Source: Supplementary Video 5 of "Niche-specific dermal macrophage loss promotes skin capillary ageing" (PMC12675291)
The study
The authors use intravital two-photon microscopy in live, anaesthetised mice to image the plantar (hind paw) skin without surgery, following resident macrophages and the superficial capillary network of the upper dermis.

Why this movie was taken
It is a time-lapse of capillary blood flow in undisturbed skin of Cx3cr1-creERT2; R26-mTmG mice, about 2 months old according to the text. Tamoxifen, given at 1 month, switches Cx3cr1-expressing cells from membrane tdTomato to membrane GFP. Green: labelled macrophages. Red: membrane tdTomato in unswitched cells, here outlining the capillaries. White: third harmonic signal, a label-free signal used to show red blood cells. No injury or drug treatment other than tamoxifen is described for this recording. Single panel; the printed clock runs from 0 to 130 min over 27 frames, so about 5 min per frame. Scale bar 50 µm.

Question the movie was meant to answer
How does red blood cell flow in individual capillary segments behave over time, and does it bear any relation to where macrophages sit?

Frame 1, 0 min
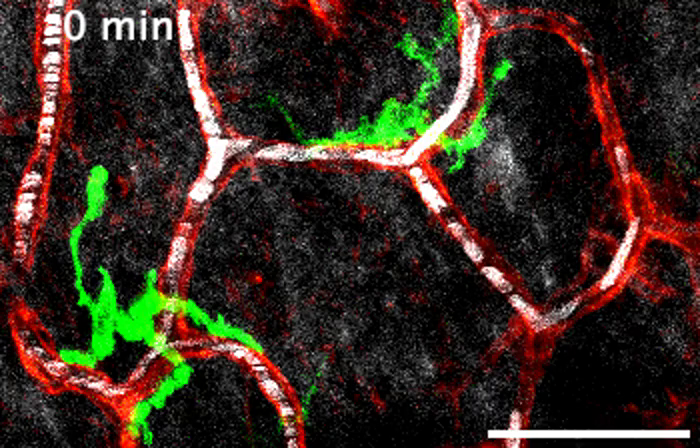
Superficial capillaries of the upper dermis form a branching mesh in which red cells travel in single file, carrying oxygen to the surrounding tissue and the epidermis above. Membrane tdTomato outlines their walls, about 4–5 µm apart where both are clear, so red cells must deform and fill the lumen. At each fork, local resistance and how cells partition between branches set the supply downstream, so neighbouring segments can carry very different traffic, and a segment can empty or stall while blood reroutes around it. Resident macrophages sit against this mesh. In mouse ear dermis, perivascular macrophages extend protrusions across the endothelium and capture blood-borne macromolecules (PMC4961461); whether their position here relates to flow is what the recording tests.

At the start, most segments contain red cells, shown by third harmonic signal. Many show broken bands, as expected if cells pass while the scan builds the image; the smoother, filled column above the central junction could be tightly packed or slow cells, and one frame cannot tell which. The arching branch beyond it holds little signal, so it is probably sparsely perfused at this instant, but the connecting vessel from its lower end to the next junction carries long trains. One GFP-labelled macrophage lies along the central segment and its junction and sends an arm up the outer side of the limb above. Another crosses a lower branch and extends arms along adjoining capillaries, plus a long process into the interstitium.

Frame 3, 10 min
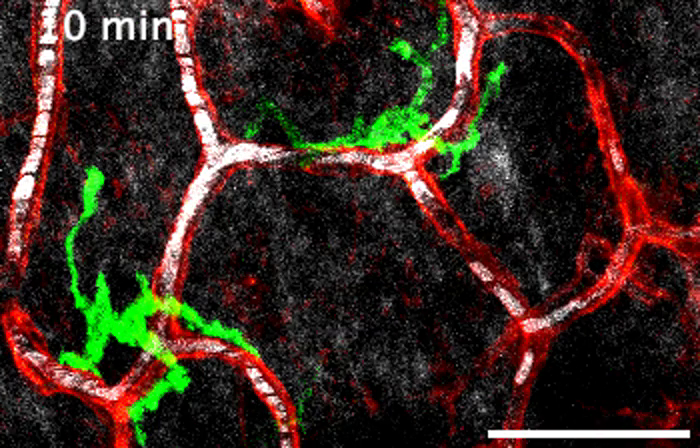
Red cell traffic shifts between segments while the capillary layout stays the same, so flow is being redistributed through an intact network. The limb descending from the left-hand fork to the lower macrophage carried separate cells at the start, filled progressively from the fork end, and now holds a nearly continuous column. That could mean more cells entering at the fork or slower, denser packing; cells normally cross a capillary in about a second or less, so images minutes apart cannot decide.

The smooth column above the central junction persisted at 5 min but is now patchier, which argues against a lasting stall there. The diagonal branch beyond that junction carries fewer cells than at the start. The connecting vessel on the right is still in traffic: its trains change place and length in each frame, and cells appear in the side vessel leaving its upper end at 5 min and, faintly, at 10 min. The arching branch stays sparse in all three frames, its one clear signal fixed near its lower end, so poor perfusion is confined to that branch so far.

Both macrophages hold their positions; the upper one lengthens a fine process toward the left-hand fork. Traffic thus changes beside stationary macrophages, with no sign yet that they drive it.

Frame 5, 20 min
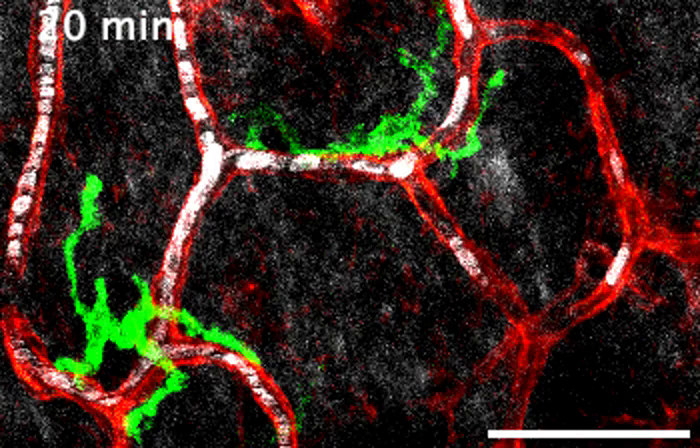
Red cell traffic halts in the connecting vessel on the right. It carried changing trains up to 10 min, but at 15 and 20 min the same signal, about 11 µm long, sits in the same place below the arching branch, with no other cells in the vessel. A lodged cell or short train fits best, although two frames cannot exclude chance. In the arching branch the lower signal also keeps its place, and a small second one shows clearly at the upper bend at 20 min, where only a faint trace was seen at the start.

The diagonal branch keeps only a short cluster of cells midway, and the vessel below its far junction, which held a cell at 10 and 15 min, shows none at 20 min. Its wall is still open, so it probably carries plasma, or cells too sparse to catch in one scan. The limb above the central junction packed solid at 15 min, then broke into separate cells, supporting intermittent traffic over a fixed stall. The limb below the left-hand fork stays well filled throughout.

The macrophage bodies stay put. The upper cell reshapes fine processes, one looping down near the left-hand fork. No labelled macrophage lies along the right-hand vessels, apart from a short arm beside the diagonal's entrance, a correlation only.

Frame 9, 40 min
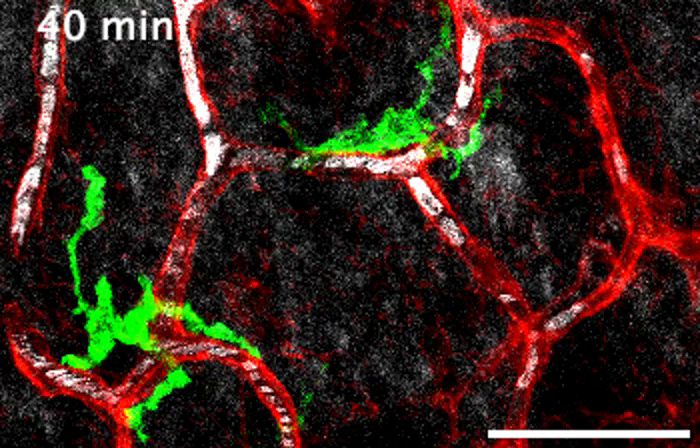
Red cell flow switches between branches at the forks. At 25 min cells run the length of the diagonal branch, and the vessel beyond it carries cells too. At 30 and 35 min both are empty, while the central segment stays well filled and the limb above its junction is nearly packed. The upper-left limb carries cells at 30 min but is mostly empty at 35 min. By 40 min cells re-enter the diagonal and the vessel beyond, as the central segment and the limb below the left-hand fork thin. Walls stay open, so cells are probably being repartitioned by small pressure or resistance shifts, without vessel closure.

In the right-hand connecting vessel, the elongated signal stays in place until 25 min, then shifts about 13 µm toward the far junction by 30 min and about 7 µm more by 40 min, keeping a length near 10 µm. This favours one lodged cell or short train that has loosened over chance sightings of new cells. The signal low in the arching branch stays put, as if lodged.

The upper macrophage withdraws most of its looping process near the left-hand fork and begins to draw in the arm on the outer side of the limb; both bodies remain anchored. The thinning limb touches the lower macrophage, so contact does not guarantee steady filling from moment to moment.

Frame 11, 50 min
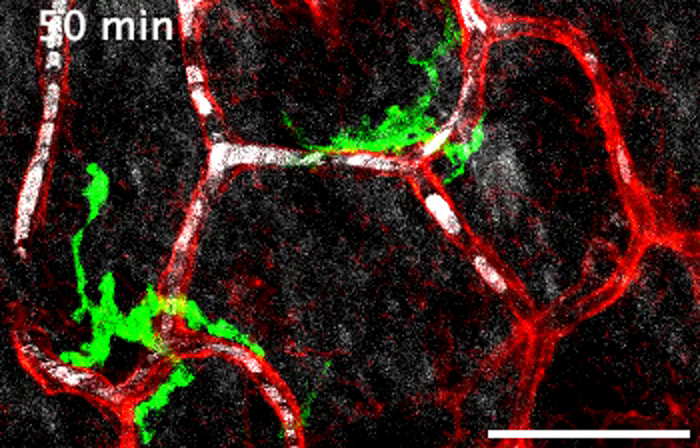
The lodged cell, or short train, near the far junction has cleared, but flow does not follow it. It sits in about the same place at 45 min and is gone at 50 min, leaving the connecting vessel open but without visible red cells. It probably slipped into the junction, though its exit was not caught. No cell has been seen entering behind it since it stopped at 15 min, so the vessel probably lacks inflow even without a plug. The vessel below that junction also empties, even as the diagonal branch carries one or two separate cells, so cells probably pass there too sparsely to be caught in each scan.

In the arching branch, two signals keep their positions. Cells stuck for this long would mean little or no flow, but adherent leukocytes or a fixed structure in the wall could look similar.

On the left, the limb below the fork regains cells as far as the lower macrophage, so its thinning at 40 min was a brief dip. The limb above the central junction is partly empty at both times. Both macrophages stay put; the upper one keeps shortening its outer arm, whose tip falls back from about 18 to 11 µm above the junction while the diagonal carries cells. Labelled macrophages still flank segments that recover, a correlation only.

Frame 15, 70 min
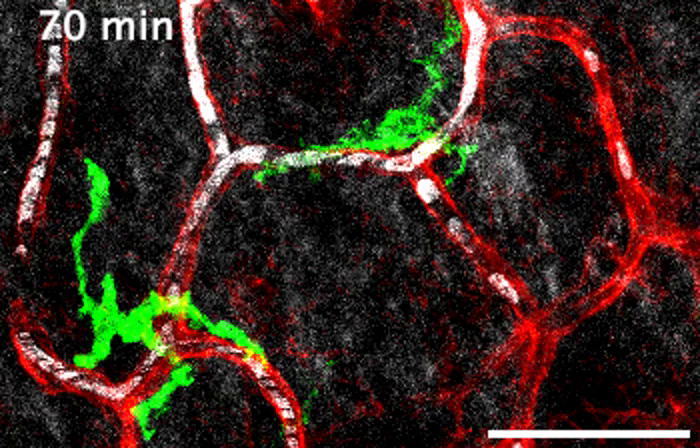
Red cells keep appearing in the diagonal branch and the vessels at its far end while the arching branch stays stagnant, so these two branches from the same limb differ persistently. The vessel below the far junction carries a cell again at 55, 60 and 65 min, and at 65 min a cell sits in that junction itself. This supports the earlier view that its empty frames reflect sparse traffic. In the arching branch, both signals hold their places through 70 min and the connecting vessel beyond carries no visible cells. Lodged cells with little flow fit best, though adherent leukocytes or wall structures remain possible.

The limb above the central junction packs at 60 min except next to the junction, and fully from 65 min; the upper-left limb packs only at 70 min. The limb below the left-hand fork thins at 60 min and refills by 65 min, another brief dip.

The upper macrophage extends a fine process along the central segment toward the left-hand fork while its arm beside the junction keeps thinning, even though the diagonal carries cells in every frame; this is probably local surveillance. Both bodies stay put, so these flow swings need no macrophage relocation.

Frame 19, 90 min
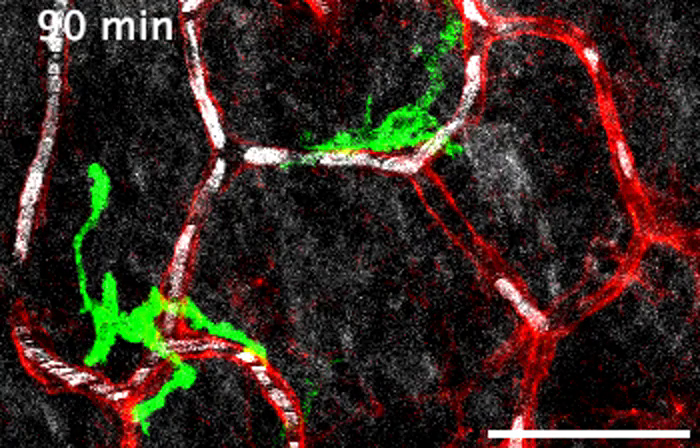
Red cell delivery through the diagonal branch falters for the longest stretch so far. By 75 min its upper part is empty, and it stays so in every frame to 90 min. Cells sit at its downstream end in all four frames, reaching into the far junction from 75 to 85 min and ending at its mouth at 90 min, while their span varies between about 8 and 18 µm. This is probably a short train in nearly halted flow, perhaps nudged back and forth by small pressure changes, although successive cells could be caught there by chance. The open walls argue against vessel closure. The arching branch keeps both fixed signals and the connecting vessel beyond stays empty of cells, so both routes to the right now look poorly supplied.

The upper-left limb, in contrast, breaks into separate cells at 80 and 85 min, then refills by 90 min.

The upper macrophage further retracts the arm beside the diagonal's entrance and its process toward the left-hand fork, while its body stays put. The arm has been shrinking since well before the branch emptied, including when cells filled it, so the lull did not start the retraction. The lower macrophage draws back the foot it holds near the lower-left capillary.

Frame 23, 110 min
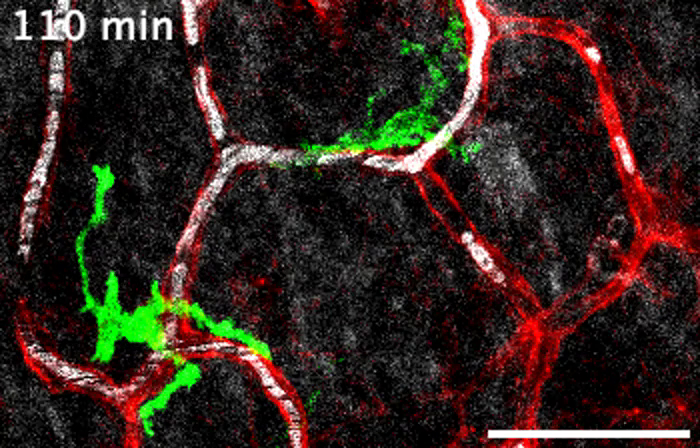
Red cells begin moving again in the diagonal branch, ending its longest lull. An elongated signal stays at its downstream end and reaches into the far junction from 95 to 105 min, when a second cell appears midway along the branch. By 110 min the junction is clear and a short train occupies the midway stretch, about 6 µm nearer the central junction than the cell seen at 105 min. Either new cells entered behind those that left, or the column slipped backward from the far end; 5 min sampling cannot show direction. The signal near the bottom of the vessel below has almost gone too, so pressure across this part of the mesh probably changed. The arching branch keeps both fixed signals.

The limb above the central junction thins near the junction at 100 and 105 min, then packs solid at 110 min. Even so, the diagonal's entrance stays empty, so a well-filled neighbouring limb does not ensure entry into that branch.

The upper macrophage's arm beside that entrance all but disappears by 100 min, then a short one regrows at 105 to 110 min, as cells reappear along the branch. The coincidence is suggestive, but the long earlier retraction did not follow the branch's traffic. The lower macrophage's foot near the lower-left capillary is almost gone. Both bodies stay put.

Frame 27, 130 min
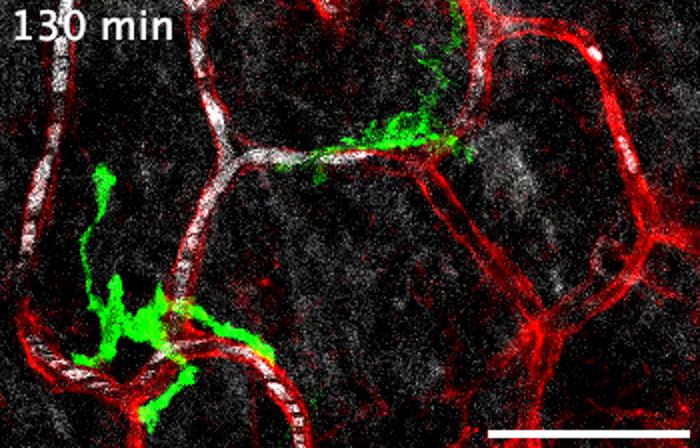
Red cells move through the diagonal branch again and then run out, probably because its supply falls. At 115 min a cell sits in its upper part, nearer the central junction than the train at 110 min, with fainter ones further along, so entry from that junction and backward slip both remain possible. Cells lie in the far junction at 120 min and in the vessel below at 125 min. The limb above the central junction thins near that junction from 120 min. By 130 min it is sparse, and the junction, diagonal and vessel below show no red cells, though their walls stay open. The limb below the left-hand fork nearly empties at 115 min, then refills by 120 min; the upper-left limb, with no labelled body beside it, thins at 120 min and partly recovers.

The upper macrophage's short arm beside the diagonal's entrance persists to 120 min and is smaller at 125–130 min, when the whole cell also fades, so a change of focal plane may contribute. The lower macrophage, whose foot toward the lower-left capillary was absent at 115–120 min, extends it again at 125 min and keeps it.

By the end, the arching branch's two signals are still in place, while macrophage-contacted segments have emptied and mostly recovered. That links position with sustained flow only loosely, since segments without a labelled body recover too.

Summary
These dermal capillaries form a mesh in which single-file red cells are shared out at each fork, so supply varies between segments although the layout is fixed. Central and left-hand segments dip and usually recover: the limb below the left-hand fork thins at 40, 60 and 115 min, refilling within about 5–10 min. The diagonal branch is intermittent. It carries cells at 0 min, empties at 30–35 min, refills at 40 min, loses cells from its upper part at 75–100 min, resumes by 105–110 min and is empty at 130 min. Its walls stay open, so changing pressure or cell partitioning is more likely than closure. The connecting vessel on the right loses its traffic for good: it carries changing trains at 0–10 min, holds one signal in place at 15–25 min, sees it move about 20 µm toward the far junction by 40 min and clear by 50 min, then shows no cells along its length to 130 min. The arching branch keeps a lower signal in place throughout and an upper one from 20 min, consistent with lodged cells and little flow. Both labelled macrophages keep their bodies anchored while remodelling processes on capillaries and in the interstitium.

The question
The movie answers partly. It clearly shows that flow differs between segments: some fluctuate and recover, the arching branch appears stalled from 0 to 130 min, and the connecting vessel changes from flowing to cell-free. In young and middle-aged mouse cortex most capillary stalls last under 8 s (PMC10495839), so stalls of ten minutes or more are long by that standard. The relation to macrophages is only suggestive. Macrophage-contacted central and lower-left segments regain cells (compare 0, 50, 90 and 110 min), whereas the arching branch and the vessels it joins lack a labelled macrophage alongside. However, the upper-left limb and far-left vessel also stay supplied without a labelled body beside them, and the diagonal falters despite a macrophage at its entrance. Neither macrophage moves toward the stalled vessels in 130 min, unlike the study's laser-clot movie, where labelled macrophages reach the clot within about 50 min, so a spontaneous stall may lack the injury cue. With two labelled cells, one field, 5 min sampling and no manipulation, cause cannot be judged; unlabelled or out-of-plane macrophages could be missed.

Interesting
1. The lower macrophage's foot near the lower-left capillary is full at 0–50 min, shrinks from about 65 min, is absent at 115–120 min and is back at 125 min. The cell probably revisits a preferred contact site. Moderately sure, because its body stays equally bright, but focus drift could still mimic it. Volumetric imaging with a vessel-surface label would test it.

2. The arching branch narrows between its fixed signals, from about 4.4 to 3.6 µm in outer width, while the diagonal stays nearly constant. Stagnation may let a capillary lose calibre, perhaps an early step toward regression, or falling pressure may deflate it. Low confidence, since one optical plane may drift off the vessel's centre. Plasma dye and imaging over days would separate these, and a leukocyte marker would identify the signals.

3. The upper macrophage's arm beside the diagonal's entrance shrinks from about 15 min, is nearly gone at 100 min and regrows as cells return at 105–115 min. Most of the retraction happened while the diagonal carried cells, so simple tracking of flow is unlikely, and the regrowth may be coincidence. Fast imaging during brief laser occlusion, and after macrophage ablation, would test any link and would also show whether cells slip backward in the diagonal, as the 105–115 min positions allow.

